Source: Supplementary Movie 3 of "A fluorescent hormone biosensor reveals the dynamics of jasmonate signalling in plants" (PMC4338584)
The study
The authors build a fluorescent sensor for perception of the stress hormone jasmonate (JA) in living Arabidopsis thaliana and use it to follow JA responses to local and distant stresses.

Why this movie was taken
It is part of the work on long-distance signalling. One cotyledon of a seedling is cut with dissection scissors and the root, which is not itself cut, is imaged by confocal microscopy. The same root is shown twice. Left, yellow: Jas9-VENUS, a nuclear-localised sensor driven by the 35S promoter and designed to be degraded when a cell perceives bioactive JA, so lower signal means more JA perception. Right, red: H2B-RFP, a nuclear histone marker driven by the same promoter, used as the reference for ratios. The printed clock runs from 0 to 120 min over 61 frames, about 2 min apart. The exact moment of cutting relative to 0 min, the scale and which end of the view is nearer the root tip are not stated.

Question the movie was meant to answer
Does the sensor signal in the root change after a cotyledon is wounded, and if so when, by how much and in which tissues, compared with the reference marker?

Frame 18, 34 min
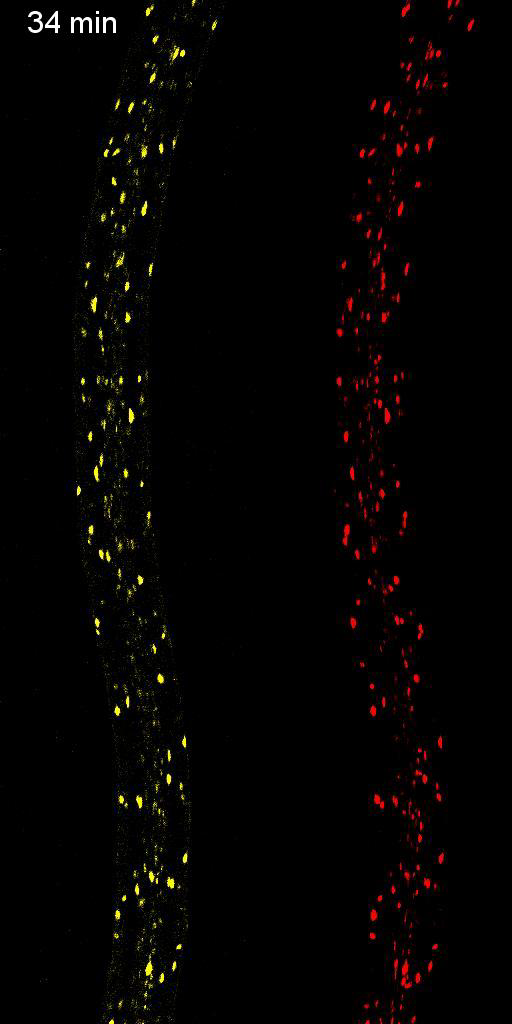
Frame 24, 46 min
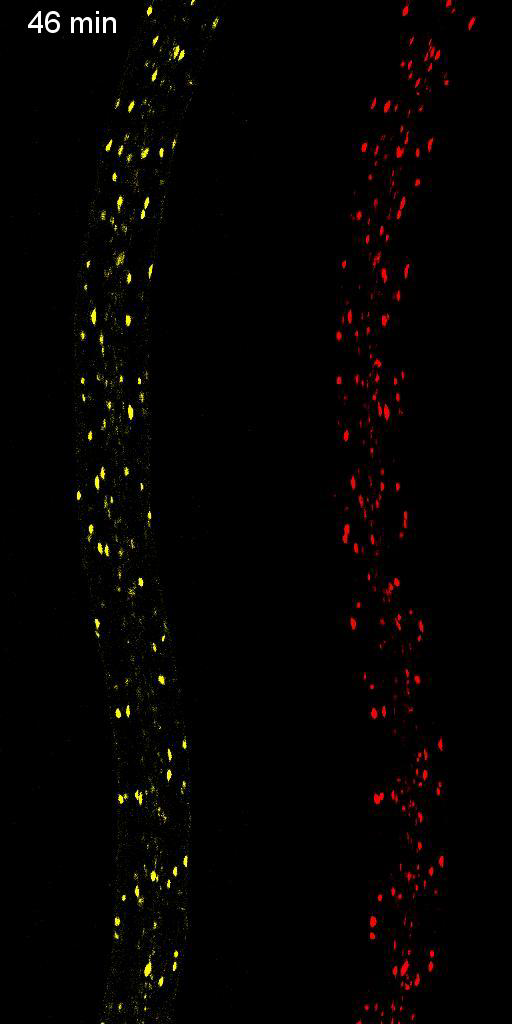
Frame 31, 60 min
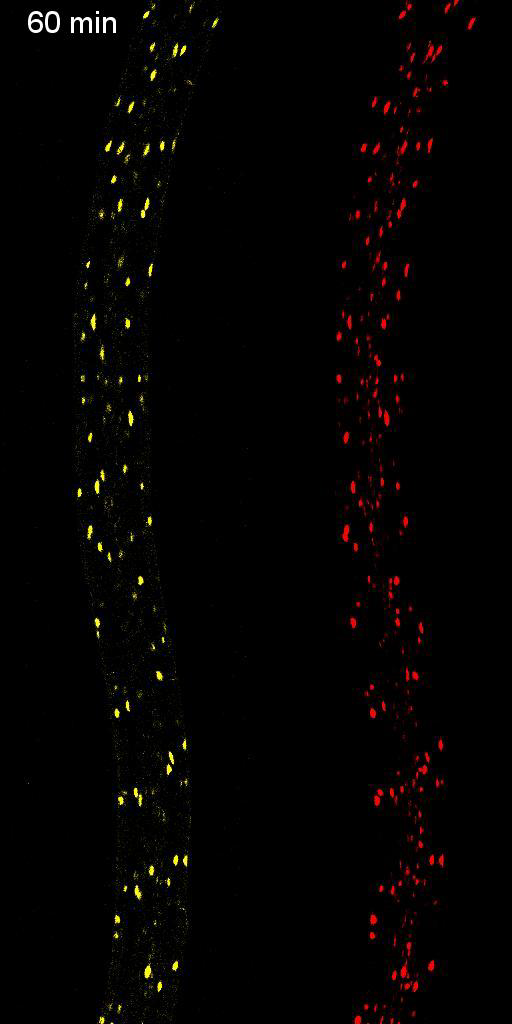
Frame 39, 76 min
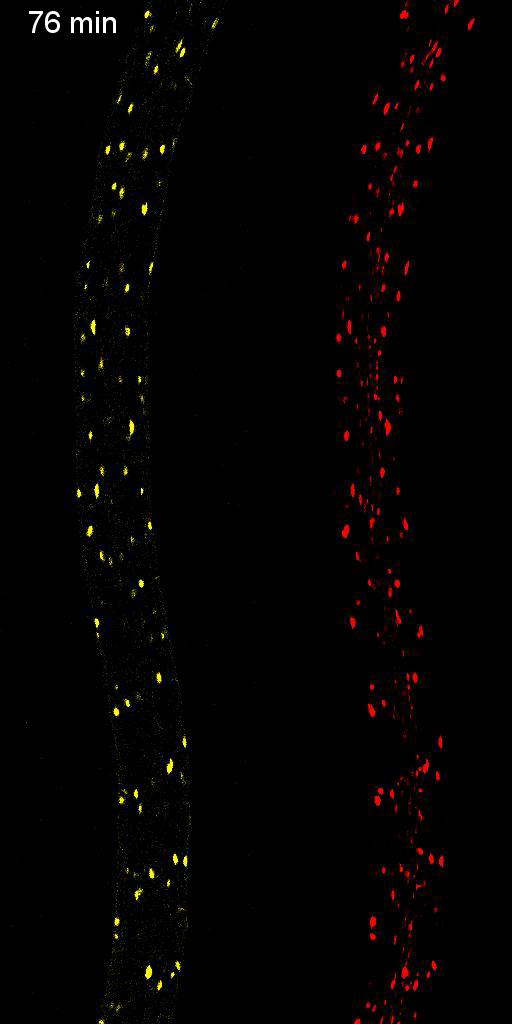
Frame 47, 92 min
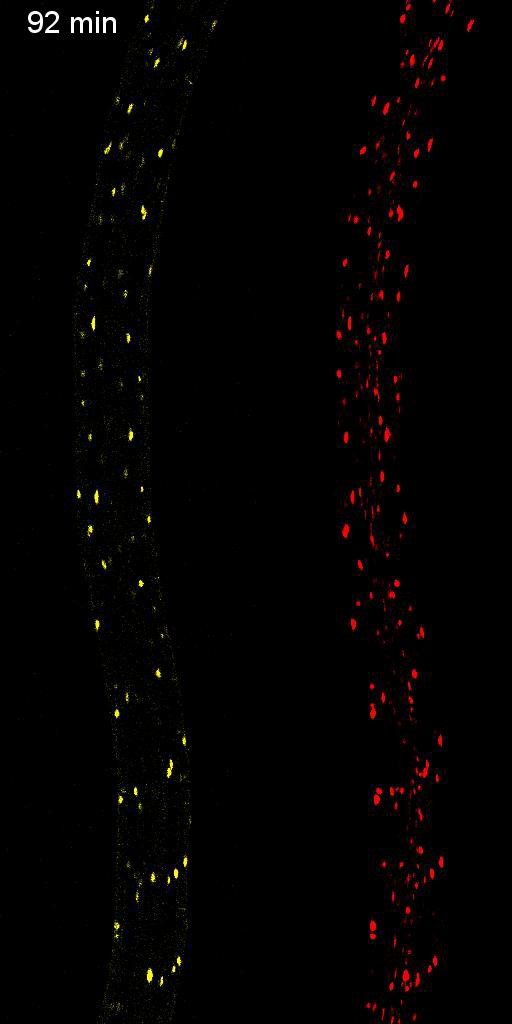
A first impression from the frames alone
Stele loses Jas9-VENUS about half an hour before the tissue only a few cell layers away. Seen: vascular nuclei begin losing sensor at about 40 min and reach about half by 60 min, when outer nuclei still hold about 90%. Outer loss is clear only from about 76 min. H2B-RFP persists in both tissues, and outer nuclei as dim as stele nuclei also lag. Known: an Arabidopsis root is only a few cells from stele to epidermis, a distance a freely diffusing small molecule should cross in far less time. Inference: the delay probably reflects something other than distance, such as restricted export across the endodermis, catabolism of JA-Ile on the way, conversion of a mobile precursor in each layer, or slow build-up to a COI1 threshold. A separate later source in the outer cells is also possible. Saturation delays the apparent outer onset but does not explain the lag of dim outer nuclei.

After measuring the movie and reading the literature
Root core senses wound hormone before outer layers
In one root, after a seedling leaf is cut, the central core loses its jasmonate sensor about 30 minutes before the surrounding layers; the source paper already plots this core-first order, and a drug movie suggests the delay is not simply crossing distance, though its cause is untested.

What has not been tested comes first. No movie or figure of this paper separates the possible causes of the delay, and the wounding movie is one root.

The observation holds. After one cotyledon of an Arabidopsis seedling is cut, nuclei in the core of the uncut root lose the jasmonate sensor before those outside it. Comparing nuclei of similar starting brightness, 12 of 12 outer nuclei reach half of their VENUS/RFP ratio later than the inner median, and 51 of 53 outer nuclei do so when bright ones are included. Medians are about 53 and 81-88 min, a lag of about 30 min. Clipping in the movie stretches this to about 45 min, and outer onset is earlier than the reader's 76 min. Removing merged tracks makes the separation complete, 11 outer against 24 inner nuclei.

It is already in the source paper. Fig 3a plots inner against outer tissue for 13 roots, Supplementary Fig 5 carries the result in its title, and the text says the second phase occurs first in the stele. By eye the mean lag is about 20 min and 12 roots range from about 10 to 31 min, so this root is at the slow end.

The paper does not discuss why so short a distance takes so long. The coronatine movie is a useful control: 41 inner and 39 outer nuclei fall to half at 4.1 and 4.9 min, with no significant difference, also among unsaturated and among dim nuclei. At that dose the outer layers are not slow to degrade the sensor and the analogue reaches every layer within minutes. This argues against plain distance and supports the reader's negative inference. Against a stronger reading: inner nuclei were slightly lower at 2 min, coronatine is not JA-Ile, and the whole-root dose response is steep, so slow build-up to a threshold or lower outer sensitivity at low ligand remain open.

Two readings did not hold up. A jump in half-time near 0.35 of the root radius looked like a boundary around the stele, but it rests on clipped nuclei and hardly any unsaturated nucleus lies there. And I did not see the paper's early small stele drop.

My judgement: real, ordinary in that the paper already reports it, with the interpretation partly supported. The likeliest cause, inferred and not shown, is that jasmonate or a precursor is supplied first to the stele and builds up later outside it.

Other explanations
1. Restriction at the stele/endodermis boundary (a subset of the broad class). For: step near rho 0.35. Against: the step rests on clipped nuclei and projected positions; only 12-15 unsaturated outer nuclei, almost none at the boundary. About 15%.
2. Outer layers less sensitive at low ligand. For: only a high dose was filmed; inner nuclei slightly lower at 2 min in coronatine. Against: half-times equal at that dose; COI1 reported in most root cell types (apex) and slightly higher in elongating epidermis. About 25%.
3. Separate later source in the outer layers. For: nothing direct; the paper proposes local root synthesis without naming a layer. About 15%, overlaps the broad class.
4. Clipping or brightness artefact. Explains about 15 of the apparent 45 min, and the brightness trend inside the outer group (Spearman 0.38). Against: 12 of 12 matched outer nuclei still lag. Below 5% as the whole explanation.
5. Plain free diffusion over a few cells. Against: coronatine reaches all layers in minutes. Caveat: different molecule and direction. Below 5%.
6. Bleaching, drift or drift of baseline. Against: mutated sensor flat for 120 min, whole root; no drift. The paper allows about 20% fluctuation without treatment, smaller than this fall. Below 3%.

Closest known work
Nearest: PMC4338584 (opened, source): the same inner-before-outer loss after cotyledon wounding, n=13. Left as new: only a saturation-free estimate for one root and the radial reading of the coronatine movie as a control.
PMC4466561 (passages read): repeated cotyledon wounding lowers Jas9-VENUS along the root including the meristem; the passages read give no radial time course.
PMC5301928 (passages read): salt activates jasmonate signalling in the meristem and the stele of the differentiation zone (JAZ1-GUS); different stress, no timing between layers.
PMC7760663 (not opened, abstract opening only): JAZ genes induced at very low JA-Ile in salt-treated roots; not radial.
Ten searches of openly licensed papers found no test of the radial delay; papers outside that collection were not searched, so this is not evidence of absence.

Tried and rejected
Band integrals mix stele nuclei with overlying outer nuclei and clipped pixels; replaced by per-nucleus tracking. A fixed pixel threshold exaggerated loss of dim nuclei; replaced by background-subtracted means. 26 of 122 tracks merge with another; removing them strengthens the separation. The step at rho 0.35 was first read as a boundary; with clipped nuclei removed it is not testable there. The fast first phase was not seen in my inner ratio sums, which rose slightly from 0.54 to about 0.6 over the first 22 min; the time of cutting is unknown and I draw no conclusion, but it does not repeat the paper's early stele drop. Bright nuclei near the midline, which I had taken to be overlying outer cells, mostly fall early (7 of 10 by 61 min), so most are probably stele; this also argues against brightness causing the lag. Isoxaben: raw analysis suggested inner first, local background subtraction left noise; not used.

